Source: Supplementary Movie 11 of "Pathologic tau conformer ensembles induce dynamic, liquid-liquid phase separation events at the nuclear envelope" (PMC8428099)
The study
The authors add brain fractions from aged transgenic mice expressing human tau with the P301L mutation to cultured reporter cells, and examine the physical behaviour of the reporter tau and its effects on the cells.

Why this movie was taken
It is one of several live recordings of seeded cells. The cells are a clonal HEK293-derived line (DS1) stably expressing the four-repeat domain of human tau, with two disease mutations (P301L and V337M, also written V377M in the paper), fused to YFP. They were seeded with S1 brain fractions containing pathogenic tau from aged TgTauP301L mice with neurological signs. The single greyscale panel is taken to be the YFP-tau signal; brighter means more reporter tau. No separate nuclear or membrane marker is mentioned. Laser scanning confocal, one frame every 10 min for 13 h 20 min; the printed clock reads hours:minutes. The Methods say live imaging began 6 days after seeding, so 00:00 is probably not the time of seeding. Scale bar 10 µm.

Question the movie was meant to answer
How do the fluorescent tau signals in living seeded cells behave over time, in number, size, shape and position?

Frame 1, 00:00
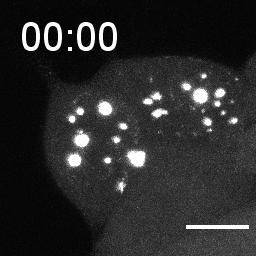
The reporter cells make the four-repeat domain of human tau fused to YFP, the stretch that normally binds microtubules and also forms the core of tau fibrils. Unseeded, such a reporter is known to stay largely soluble and spread through the cell. Misfolded tau from the mouse brain can act as a template, recruiting soluble reporter into assemblies that persist as the cells grow. The P301L and V337M mutations make that conversion easier. The recording asks whether these assemblies behave as fixed solids or as bodies that can move, fuse, split, grow or dissolve.

Conversion is already well advanced, as expected if filming began days after seeding. Reporter tau is concentrated in roughly twenty inclusions over a dim diffuse pool, so some tau apparently remains soluble. Several inclusions are smooth and round, about 2–2.5 µm across, though saturation may enlarge them and hide internal structure. Roundness would suit a liquid-like droplet, but one image cannot exclude a compact solid. Others are lobed, paired or ragged, perhaps touching bodies or fibrillar clumps. The inclusions form two groups, probably in two adjoining cells or compartments; without a nuclear marker, nuclear and cytoplasmic tau cannot be separated. The neighbouring area below shows only diffuse tau in this plane.

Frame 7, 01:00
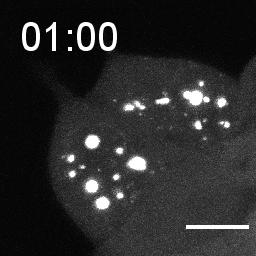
The round tau inclusions of the left-hand group are being carried together, as if embedded in one turning body, probably the nucleus. Three large spheres and several small ones keep roughly their spacing (the outer two large ones stay nearly 10 µm apart) while the array turns about 40° counterclockwise and drifts toward the cell's lower side. By 00:20–00:30 a faint, beaded tau outline rings the whole array, as tau at the nuclear envelope would. In isolated Caco-2 cells, actomyosin turns the nucleus at about 50° per hour (PMC12387757), a comparable rate. These spheres stay round and separate, without visible growth.

The larger lobed body lies on the edge of that outline, does not follow the turn and changes shape, so it is probably in the cytoplasm against the nucleus. A small inclusion seems to meet it near 00:30 and lies apart by 01:00. Between the groups, irregular inclusions clump, regroup and separate within 10–20 minutes. They are probably pushed or transported into contact without coalescing into rounded drops, though passing at different depths could mimic contact.

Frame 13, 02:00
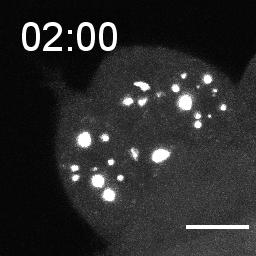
The left-hand inclusions keep turning together, then stop: the line through the outer two large spheres rotates about 15° counterclockwise by 01:30 and makes no further net turn. Their spacing widens to nearly 11 µm by 01:30, shrinks to about 8.5 µm by 01:50 and recovers to about 9 µm. The nucleus, if it is the carrier, is therefore probably tilting as well as turning. The middle and lower spheres come into contact at 01:50 and remain two bodies. Faint envelope-like signal borders the array again at 01:40–01:50. The large lobed tau body again goes its own way, moving about 4 µm away and changing outline while staying whole, which favours a cytoplasmic position. Ragged tau gathers beside it from about 01:10; whether it assembled there, was shed or came into focus is unclear.

In the right-hand group, a compound inclusion separates by 01:10 into a large sphere and small ones, showing that its lobes were touching rather than merged. Between the groups, a ragged chain divides by 01:20, and two irregular bodies join into a branched form at 01:40, then part by 01:50. Repeated contact without rounding suggests cohesive, solid-like aggregates moved by the cell, though overlap in depth remains possible.

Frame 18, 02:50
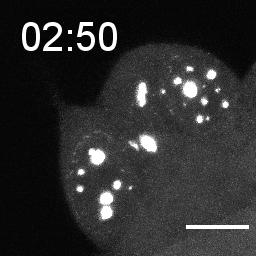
Curved, beaded tau signal now outlines the upper side of the left-hand inclusions more clearly than before, and it persists from 02:10 onward. It probably marks tau at the nuclear envelope, where tau forms a ring in another HEK293-derived reporter line (PMC12934672), so it strengthens a nuclear position for these spheres. They are not rigidly fixed, however. The turn reverses, mostly after 02:40: the line through the outer two large spheres swings about 15° clockwise, while the lower pair swings nearly 40° and closes to contact. Tilting may contribute. The pair stays as two round bodies. A small inclusion reaches the upper sphere at 02:20, is indistinguishable at 02:30–02:40, and a bump shows on the opposite side at 02:50, so passage in depth is as plausible as fusion.

Between the groups, three irregular aggregates gather by 02:10 and stay together, rearranging into a rod about 4 µm long. Adhesion without rounding suggests solid-like tau. The lobed body returns toward the ragged tau, whole but changing outline, perhaps by turning over.

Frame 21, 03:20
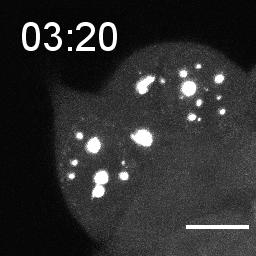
The left-hand tau inclusions touch and part without coalescing, which now argues against the fusion left open at 02:50. The bump on the upper sphere separates by 03:00 as a small body and lies nearly 3 µm from it, centre to centre, by 03:20, so the two were either touching or overlapping in depth. The touching lower pair also remains two bodies for the full 30 minutes. Rotation has nearly stopped, but the outer large spheres draw from about 9 to 7 µm apart, and the smaller bodies shift around them. The nucleus is probably tilting or deforming, with some inclusions free to move inside it. Faint envelope-like signal persists through 03:10.

In the presumed cytoplasm, the ragged tau meets the lobed body at 03:00 and shortens into a knob by 03:20, suggesting adhesion or incorporation, though overlap is possible. The nearby rod tilts and bends but stays whole and does not round up, consistent with a cohesive aggregate that the cell rearranges.

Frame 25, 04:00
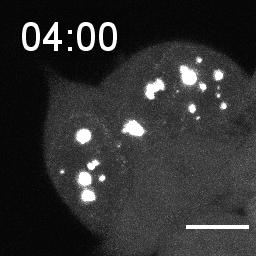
The left-hand nucleus, if it is the carrier, probably tilts back. Its outer large tau spheres had closed to about 7 µm but return to nearly 10 µm by 03:40, a reversal that a permanent change in nuclear shape would not explain. The touching lower pair begins to part from 03:40, its centres moving from about 2 to 2.5–2.8 µm apart, after more than an hour in contact. This contact left both spheres round, so it was adhesion or crowding, not fusion. Smaller inclusions change neighbours every 10–20 minutes, so they are probably only loosely held. One touches the upper sphere at 03:40–03:50 and is gone by 04:00; the sphere has not visibly grown, leaving absorption and loss from the focal plane equally open. Faint envelope-like signal lies above this sphere at 03:30 and again at 03:50–04:00.

In the right-hand group, a small inclusion meets the large sphere at 03:30 and remains a distinct bump, again without coalescing. In the presumed cytoplasm, the rod bends into a hooked, lobed chain without dividing. The lobed body turns and moves about 2 µm without shedding the ragged tau, favouring attachment or incorporation over overlap.

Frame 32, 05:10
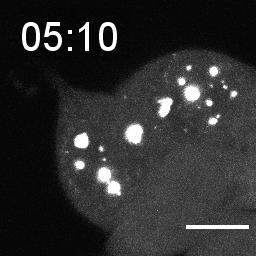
The right-hand tau inclusions are also carried as a group, which makes a second nucleus a reasonable guess, in this cell or its neighbour. Between 04:20 and 04:30 most of its medium and small inclusions swing about 15–45° counterclockwise around the large sphere, and by 04:40 they swing back. They then turn again by 05:10, ending about 30–40° counterclockwise of where they began. The left-hand array turns separately, its outer large spheres rotating about 30° counterclockwise, mostly between 04:20 and 04:40, and it continues while the right-hand array swings back. Opposite turns at one moment argue against a simple rotation of the whole field.

Contacts still come apart. A bump reappears on the left group's upper sphere at 04:10 and is a separate body by 04:20, so the disappearance at 04:00 was probably overlap or loss of focus, not absorption. The small inclusion on the right-hand large sphere also detaches and reattaches. The lower-left pair draws apart by 04:40, then touches again by 05:10 as two bodies.

In the presumed cytoplasm, the chain reshapes between rod and lobed forms without breaking. The lobed body looks more compact, which could be packing, turning or slow rounding; one view cannot distinguish these.

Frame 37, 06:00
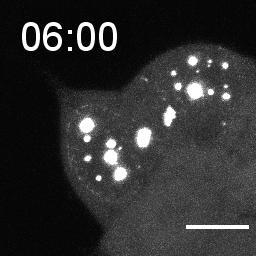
The right-hand tau inclusions turn about 40–45° counterclockwise around their large sphere, nearly all between 05:20 and 05:40, then stop. So many separate bodies starting and stopping together points to one carrier, probably a second nucleus. In the left group the three large spheres shift together by about 2.5 µm with almost no net turn, so the two arrays move independently.

The left group's smaller inclusions cross between these spheres in opposite directions: a medium one passes a smaller one near 05:40 and reaches the middle sphere by 06:00, while two small ones emerge at 05:30 on the other side and move outward. The nucleus may be rolling about the line of large spheres, though shedding of the small bodies is possible. Faint envelope-like arcs partly enclose this array by 06:00, supporting a nuclear position.

In the presumed cytoplasm, the lobed body is oval and angular again, weakening the slow-rounding idea from 05:10. The chain folds into a compact, irregular form without breaking, as a cohesive aggregate would.

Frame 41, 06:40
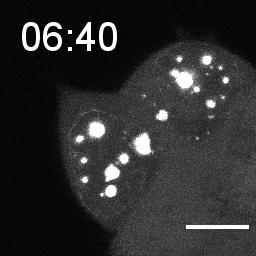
Both tau arrays now turn clockwise, probably as two nuclei rotating within their cytoplasm. The right-hand inclusions turn about 35–50° around their large sphere, mostly after 06:20, largely undoing the turn at 05:20–05:40. The left-hand array turns about 22° over the whole interval. Shared timing could mean a common mechanical input, but the line between the groups tilts slightly the other way, so this is not whole-field rotation. A clearer envelope-like arc caps the left array at 06:40, supporting a nuclear position.

The medium inclusion separates from the left group's middle sphere by 06:10, another contact without fusion. A bump on the lower sphere becomes a separate small body by 06:30, while the middle sphere turns angular. Roundness may therefore depend partly on viewing angle, or an attached particle may distort the outline.

In the presumed cytoplasm, the chain opens into a rod at 06:10, then shrinks to a knob about 2 µm across, which could be folding or an end-on view. The lobed body becomes wedge-shaped with sharp corners, favouring a solid.

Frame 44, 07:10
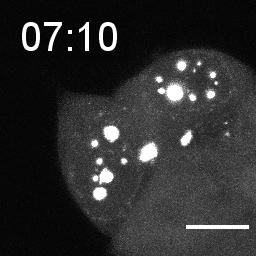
The two presumed nuclei now turn in opposite directions at once. Right-hand tau inclusions swing slightly clockwise until 06:50, then about 40–45° counterclockwise around their large sphere by 07:10. The left-hand array turns about 24° clockwise, mostly after 06:50, with its outer large spheres still nearly 10 µm apart. Each is probably driven by local cytoskeletal forces, weakening the common input suggested at 06:40.

In the left group, small inclusions move inward while the middle and lower spheres move outward, so the nucleus may also be rolling. The medium inclusion's apparent diameter shrinks steadily from about 1.6 to 1 µm. It is probably leaving the focal plane, though dissolution cannot be excluded. The bump on the right-hand large sphere, hidden at 06:50, is nearly separate by 07:10, so it had not fused.

In the presumed cytoplasm, the knob travels about 5 µm and shows as a notched body, then a short rod, favouring a folded or end-on aggregate over a droplet. The lobed body stays angular.

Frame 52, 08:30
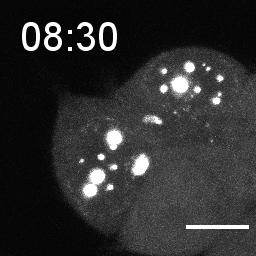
The left-hand presumed nucleus is rocking rather than steadily turning. Its outer large tau spheres swing about 10° clockwise by 07:40, back by 08:00, then about 15° clockwise again by 08:30. From 07:20 to 07:50 a fine tau outline closes around the array's lower end and runs up its flanks, leaving the lobed body just outside. This is strong support for an envelope with round tau inside it and the lobed body in the cytoplasm. Arcs cap the array around 08:20. A small inclusion touches the upper sphere at 07:40 and is indistinguishable at 07:50; one lies below it by 08:00 and is touching it by 08:30, so passage over or behind the sphere remains plausible. The medium inclusion fades by 07:40, but compact bodies occupy that region by 08:00, favouring focal change over dissolution, although identity is uncertain.

In the right-hand group, the small neighbour again leaves the large sphere, and several outer inclusions turn 15–20° clockwise, mostly after 07:50. A faint arc borders the far side of this group at 07:30–07:50.

In the presumed cytoplasm, the rod bends and travels about 6 µm. At 08:30 it is dimmer and granular with one bright end; it may be defocused, loosening or starting to disassemble. The lobed body stays whole, pointed and then oval, probably by turning.

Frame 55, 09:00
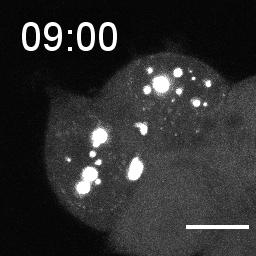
The right-hand tau inclusions behave as cargo of a second nucleus that probably rolls partway and back. By 08:40 the inclusions above and beside the large sphere converge and touch; at 08:50 they look like a single oval body, and by 09:00 they are two bodies again, roughly in their 08:30 arrangement. A merged droplet would be unlikely to reverse this neatly, so the contact was probably overlap in depth or adhesion. Faint punctate, envelope-like signal outlines much of this group at 08:40–08:50, the best support yet for its nuclear position. Similar arcs lie above and below the left array at 08:50.

In that left array, the bump on the upper sphere is hidden at 08:40 and visible again by 09:00, while the lower pair stays two bodies.

In the presumed cytoplasm, the dim rod is bright and lobed by 08:40, so its dimming at 08:30 was probably focal, not disassembly. It then becomes a small hooked body, probably by turning or partly leaving focus.

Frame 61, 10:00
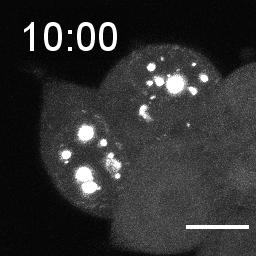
The left-hand presumed nucleus turns counterclockwise, fastest in the last ten minutes, and probably rolls as well. Its outer large tau spheres rotate about 20° and the still-unfused lower pair swings nearly 50°. By 10:00 three small inclusions have shifted together about 2 µm toward the lobed body, with a larger one appearing on the opposite side, as expected if the nucleus rolls about the line of spheres. Envelope-like arcs border this array.

The right-hand array also rearranges between 09:50 and 10:00. Its large sphere moves about 3.5 µm, some neighbours shift less, and a medium body appears against its trailing side. A flat turn would not do this; a roll in depth would, though individual neighbours cannot be followed through it. A fine arc borders the far side of this group at 09:20.

In the presumed cytoplasm, the lobed body stays angular to 09:40, becomes knobbed at 09:50 and is dim and granular by 10:00. It may be loosening, or the focal plane may now graze it. The bright bodies beside it could be the shifted nuclear inclusions rather than fragments. The former rod also dims and turns granular at 09:40, then brightens into a hook, so its change is probably focal. This texture, where saturation no longer hides it, suggests clustered subunits rather than uniform liquid.

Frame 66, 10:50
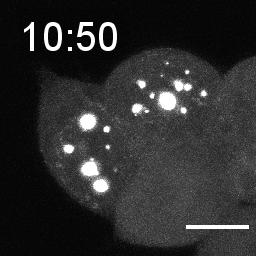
The angular tau body beside the left-hand presumed nucleus probably slides beneath or above it. Its granular signal dims through 10:10, then becomes a haze that drifts from the nuclear edge toward the middle sphere and lies inside the array by 10:50. A travelling patch favours loss of focus over loosening, though disassembly remains possible. The small round inclusions that overlapped it now stand apart, so they probably were separate bodies rather than fragments.

The outer large spheres spread from about 8.5 to 10 µm, as if the nucleus tilts back into the plane, and the lower pair parts by 10:50 without having fused. A small inclusion crosses about 4 µm to reach the middle sphere.

In the right-hand group, the large sphere's neighbour disappears at 10:40 and a similar body appears on the opposite side at 10:50; passage in depth would explain this without absorption. The former rod dims, then becomes a bright knob with a granular tail that reduces to small puncta, through turning or possibly shedding.

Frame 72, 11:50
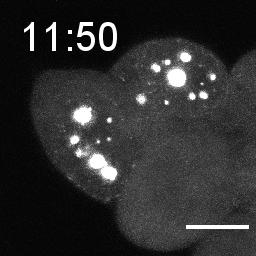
The angular tau body has probably passed over or under the left-hand presumed nucleus, as guessed at 10:50. Its haze sharpens beside the medium inclusion at 11:00, lies on the array's outer side as a granular patch about 2 µm across from 11:10 to 11:40, and gains a bright knob by 11:50. Reappearing on the far side argues against simple dissolution, but it remains dimmer than at first, so partial loosening is still possible. The presumed nucleus rocks meanwhile, its line of outer large spheres swinging roughly 10–15° back and forth.

Most contacts remain reversible or unfused: the medium inclusion touches the upper sphere at 11:20–11:30 and then parts, while the lower pair meets again by 11:40 as two bodies. One contact lasts: a tiny bump docks on the upper sphere at 11:20 and stays as a corner through 11:50, neither leaving nor flattening.

Between the groups, the former rod's knob dims to a granular spot by 11:30 and brightens again by 11:50, favouring a focal change over disassembly. Outer right-hand inclusions turn about 30–50° counterclockwise between 11:20 and 11:40 and then 15–20° clockwise. The two bodies nearest the sphere's lower side do not follow the first turn, so their nucleus probably rolls too.

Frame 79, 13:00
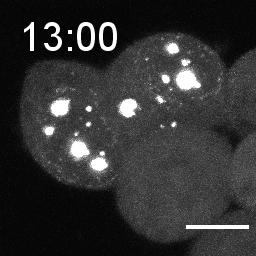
Two small inclusions dock on the right-hand large tau sphere by 12:10 and do not visibly detach. They form a short chain on it at 12:20; one remains distinct at 12:30 while the sphere looks oval, and by 13:00 only a tapered corner is left. This is the movie's best candidate for slow incorporation, but the outer body could instead have rolled behind the sphere. On the left group's upper sphere, the corner-like bump also stays attached throughout.

The former rod between the groups probably turns or moves back into focus as a folded aggregate. Its granular spot is replaced between 12:00 and 12:10 by a bright, lobed body nearly 3 µm across. A notch in its outline persists for 50 minutes; surface tension would be expected to smooth this in a free liquid drop, so a cohesive solid fits better.

Right-hand inclusions shift counterclockwise by unequal amounts, roughly 20–50° for most, so their nucleus is probably turning and rolling. A punctate envelope-like outline surrounds much of this group at 13:00 and leaves the notched body outside, supporting its cytoplasmic position.

The left array turns only about 10° counterclockwise, and its lower pair separates again as two bodies. The angular body's haze persists faintly to 12:20, then is lost from view by 12:40; leaving focus and dissolving both remain possible.

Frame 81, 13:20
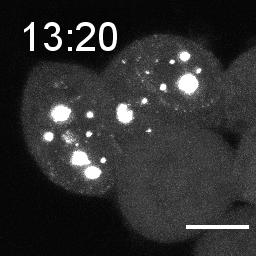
The right-hand large tau sphere loses the corner left by the inclusions that docked at 12:10 and is round by 13:20. Incorporation would explain this, but the sphere also shifts nearly 2 µm and back, so the remnant could lie hidden in depth. Another neighbour touches it at 13:10 and stands apart by 13:20, a contact without fusion. Envelope-like signal partly encloses this group at 13:10. The left group's lower pair touches again, still as two bodies.

The notched body between the groups reverses its rounding, so the rounder shape at 13:00 was probably a viewing angle. It shows a claw-like edge with a small adjacent punctum at 13:10, then becomes a two-lobed body about 3 µm long, as expected if a cohesive aggregate turns over. A granular patch about 2 µm across reappears between the left group's upper and middle spheres. If it is the angular body, its loss by 12:40 was focal; a different aggregate would look the same.

Over 13 hours the large spheres persist and probably grow. The right-hand one widens from about 2.3 to 3.1 µm and the left three from 2.0–2.2 to 2.3–2.7 µm, while a medium neighbour gains only about 10% and diffuse tau changes little. Saturation could exaggerate this. Persistence with mostly reversible contacts favours solid or gel-like bodies; fluidity inside them was not tested.

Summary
Seeded DS1 cells kept reporter tau in persistent inclusions over a dim diffuse pool, with templated conversion already advanced at 00:00. Round inclusions moved as two arrays, probably inside two nuclei that rocked and rolled independently. The left array turned about 40° by 01:00 and partly reversed by 02:50. The right turned 40–45° between 05:20 and 05:40, then largely turned back by 06:40. A faint, beaded tau outline around the left array from 00:20, nearly closed at 07:30, and around the right by 08:50 and 13:00, supports a nuclear position.

Irregular tau, probably cytoplasmic, moved separately and lay outside these outlines. Three aggregates joined by 02:10 into a chain that bent, folded and turned without rounding into a drop. The angular body turned granular by 10:00, probably passed across the left nucleus by 11:10, and may be the patch seen at 13:20. Touching spheres repeatedly separated.

The large spheres enlarged gradually: the right-hand one widened from about 2.3 to 3.1 µm, and the left three by roughly 0.2–0.5 µm, while diffuse tau stayed nearly constant. Saturation and focus make growth likely rather than proven.

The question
The movie answers this partly. Position is clearest: inclusions move continually, in coordinated arrays or individually. Shape differs by group: most large array bodies stay nearly round, while presumed cytoplasmic bodies remain irregular and change outline (03:20, 06:40, 13:20). Contacts are mostly reversible: the lower left pair touches at 03:20, is apart at 06:40, and touches again at 10:00 and 13:20 as two bodies. One exception is possible: two small inclusions dock on the right-hand sphere by 12:10, shrink to a corner by 13:00 and are gone from its outline by 13:20, through incorporation or by rolling behind it. Total number is unresolved because small bodies enter and leave one focal plane. The largest sphere's apparent size rises throughout. Internal fluidity was not tested.

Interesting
The right-hand sphere's growth could reflect recruitment of soluble tau or transfer from smaller inclusions such as those that docked at 12:10. It enlarged before that docking too, so docking cannot be the whole cause. I have moderate confidence in growth, low in its source. Unsaturated z-stacks would measure volume; photoconverting soluble tau or a small inclusion would identify the source.

Tau's assembly form may depend on compartment: arrays hold round bodies, while bodies outside them are lobed or granular. In another HEK293-derived reporter line, nuclear tau aggregates form in nuclear speckles, after cytoplasmic aggregates and a perinuclear tau ring (PMC12934672), so speckle components may shape the round ones. Different tau strains or cytoskeletal forces could also explain this. I am fairly sure of the shape difference, less of the compartments. Nuclear, envelope and speckle markers, and FRAP in each compartment, would test it.

The presumed nuclei rock and roll repeatedly, with tau signal at their edges. Rocking may be normal: actomyosin steadily rotates nuclei of isolated Caco-2 cells at about 50° per hour (PMC12387757), although there in one direction only. Alternatively, tau may disturb nuclear anchoring. Rotation of the arrays is well supported; a tau effect is a guess. Tracking marked nuclei in seeded and unseeded cells, with actomyosin, dynein or microtubules inhibited, would separate these.

